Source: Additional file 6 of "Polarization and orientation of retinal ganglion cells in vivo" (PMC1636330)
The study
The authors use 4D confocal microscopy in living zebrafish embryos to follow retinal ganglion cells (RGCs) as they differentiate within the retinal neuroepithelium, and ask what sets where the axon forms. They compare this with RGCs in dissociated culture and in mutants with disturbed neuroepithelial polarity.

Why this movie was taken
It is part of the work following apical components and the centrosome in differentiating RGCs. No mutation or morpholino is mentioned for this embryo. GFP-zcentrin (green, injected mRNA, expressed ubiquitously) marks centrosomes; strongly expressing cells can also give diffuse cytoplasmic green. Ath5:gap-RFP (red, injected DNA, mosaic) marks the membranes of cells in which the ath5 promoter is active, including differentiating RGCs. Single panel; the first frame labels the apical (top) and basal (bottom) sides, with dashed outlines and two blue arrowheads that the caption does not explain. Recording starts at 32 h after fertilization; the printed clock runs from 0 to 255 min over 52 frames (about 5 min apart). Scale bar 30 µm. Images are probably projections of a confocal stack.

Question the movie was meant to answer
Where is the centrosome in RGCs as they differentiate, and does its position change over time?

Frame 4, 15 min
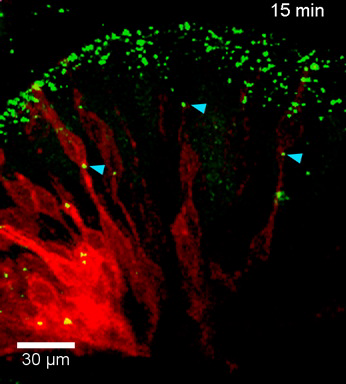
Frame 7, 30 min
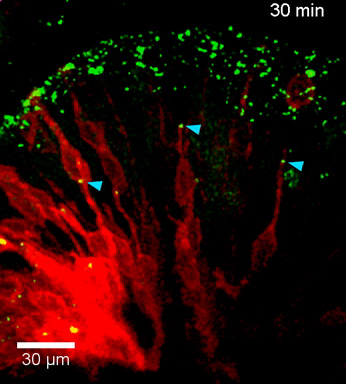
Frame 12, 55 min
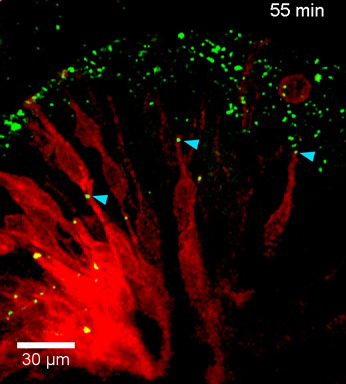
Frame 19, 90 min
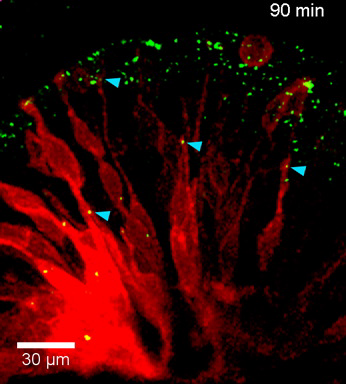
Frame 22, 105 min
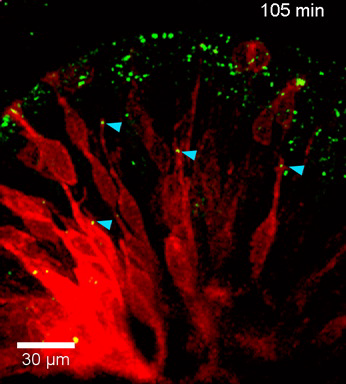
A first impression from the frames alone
The young RGC soma slides back toward the apical side while its basal link is not visible, then returns and makes a probable axon. Frames: from 10 to 35 min a faint Ath5 membrane trail joins the soma to the basal zone. By 40–55 min the basal end is blunt, with a dark gap below it, and the soma has moved apically by very roughly 15 µm. The centrosome moves much less, so the tip-to-soma distance shrinks from above and below. The central soma shifts basally over the same period, so simple drift is a poor explanation. By 130–145 min the soma has returned basally and a basal foot is visible. The probable axon comes later, from 170 min. Established: RGC somata normally move basally with an attached basal process. Inference: temporary loss of basal attachment may let the apical tether or neighbours push the soma back, and reattachment may be needed before an axon forms. The notes report the apical shift but do not link it to the basal end. A thin process that is out of the volume or too dim is the main alternative.

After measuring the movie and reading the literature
A young neuron slips back, then returns
In one living zebrafish retina, one newborn ganglion cell's body backed away from the inner surface for about an hour while the thin strand below it could not be seen, then came back, showed a strand again, and put out its probable axon.

The deciding test, whether the basal strand truly parted, needs the raw 3D stack and cannot be run; cutting the process or marking the basal lamina is also unavailable. What follows is one event in one cell. None of four other labelled somata or soma pairs in the movie reversed, and neither of the two other movies opened showed a match.

Newborn retinal ganglion cells normally carry their cell body to the basal surface, release the apical surface and grow an axon. The right marked cell briefly goes the wrong way. Its soma stays near y = 240-245 px until 40 min, rises to about 221 by 55 min, stays until about 80 min and then descends. Meanwhile most landmarks, above and beside it, move about 15-22 px basally. A drift-and-tilt model fitted to nine other landmarks leaves 38-42 px unexplained at 65 min, more than for any other landmark. Tilt in depth is not fully excluded.

The strand below the soma also disappears: about half or more of soma brightness in most frames from 10 to 35 min, weak at 40, background from 45 to 90, visible again from 95 min. An aligned average is black where a synthetic line of a few counts would show. But the images are clipped at black and are projections of all or most of the stack, so 'not visible' is not 'absent'.

Several measurements count against the proposed mechanism. About 40% of the relative shift had happened by 40 min, with the strand still visible, so movement may have stretched it out of sight. When the strand reappears, the soma still lags by 15-19 px; it recovers by 150 min. In another movie a cell with a free-looking basal tip continued downward. An Ath5-positive cell just above moved apically and rounded up shortly before, so a push or crowding is a good alternative. Micrometre distances are uncertain: the movie bar and the Fig 6G bar disagree nearly threefold, giving 7-19 um.

Fig 6G shows this cell at times that skip the excursion. The paper describes basal-process re-extension and apical-tip reversals, but I found no soma reversal. The nearest later result, read through a review, is that RGC translocation relies on basal attachment and that rare cells lose it and recover by multipolar migration. What may be left as new is reversal while bipolar, in one cell. Cause, mechanism and the need to reattach before axon growth are untested.

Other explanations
1. A continuous but thinned process below the display black level or outside the projected stack (about 35%). For: black level clipped to zero, projections of all or most of the stack, variable visibility (frames 2 and 5), stretching thins it. Against: it would have to fall from a predicted 17-29 counts to about zero through frames 10-19.

2. A neighbour displaced the soma (about 30% as the driver; compatible with loss or stretching of the process). For: an Ath5-positive cell above went apically and rounded up at frames 3-7, before the fast RGC shift; the lag began with the link still visible. Against: no force or unlabelled nuclei visible.

3. Rotation or tilt changing projected position (about 8%). For: excursion peaks with lateral drift; drift not rigid; mitotic cell above also moved slightly apically. Against: affine residual -38 to -42 px, larger than any other landmark's leave-one-out error; the cell changes shape.

4. The 'link' was a neighbour's membrane and the soma was never attached (about 15%). For: the foot persists beside the central cell throughout. Against: the strand runs from soma base to foot in several frames and is seen there again.

5. Wrong cell identity (under 5%): cell and centrosome are continuous.
These are not mutually exclusive.

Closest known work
Nearest opened: PMC5767219 (review, passages), summarising Icha et al. 2016: translocation depends on inherited basal attachment; in rare cases zebrafish RGCs lose the basal process, then detach apically and move basally in multipolar mode. Same: loss of the basal process in a translocating RGC and recovery. Left as possibly new: the soma backs up and the cell stays bipolar. Icha et al. itself was not in the open collection, so I could not check whether it already shows backsliding.
PMC1636330 (opened, source): same cell; basal-process re-extension and axons without visible basal process; soma reversal not mentioned.
PMC3087191 (opened, passages): re-extending basal process contacts Laminin 1 before axon formation; without laminin it retracts and the cell enters Stage 2. Same: contact precedes axon. Different: no soma reversal in the passages read.
PMC4823885 (opened, passages): apical cilium dynamics in RGCs; nothing on soma reversal in what I read.
PMC2791877, PMC7538155 (abstracts only): stochastic nuclear movement and crowding in retinal progenitors; plausible passive displacement.

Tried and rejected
Uniform drift and affine tilt: rejected for the y movement, shared drift accepted for x. Bleaching or global dimming: rejected, red rises while the link vanishes. Noise-limited detection: aligned average with synthetic lines, limited by clipping. Duplicate frames: no near-identical neighbours. An automatic width trace and fixed-threshold segmentation broke on several frames; a check used instead. A check output was cut off at frame 31. Repetition in S2 and S5: no matching case. 'Link loss starts the movement' was dropped because the lag begins earlier.

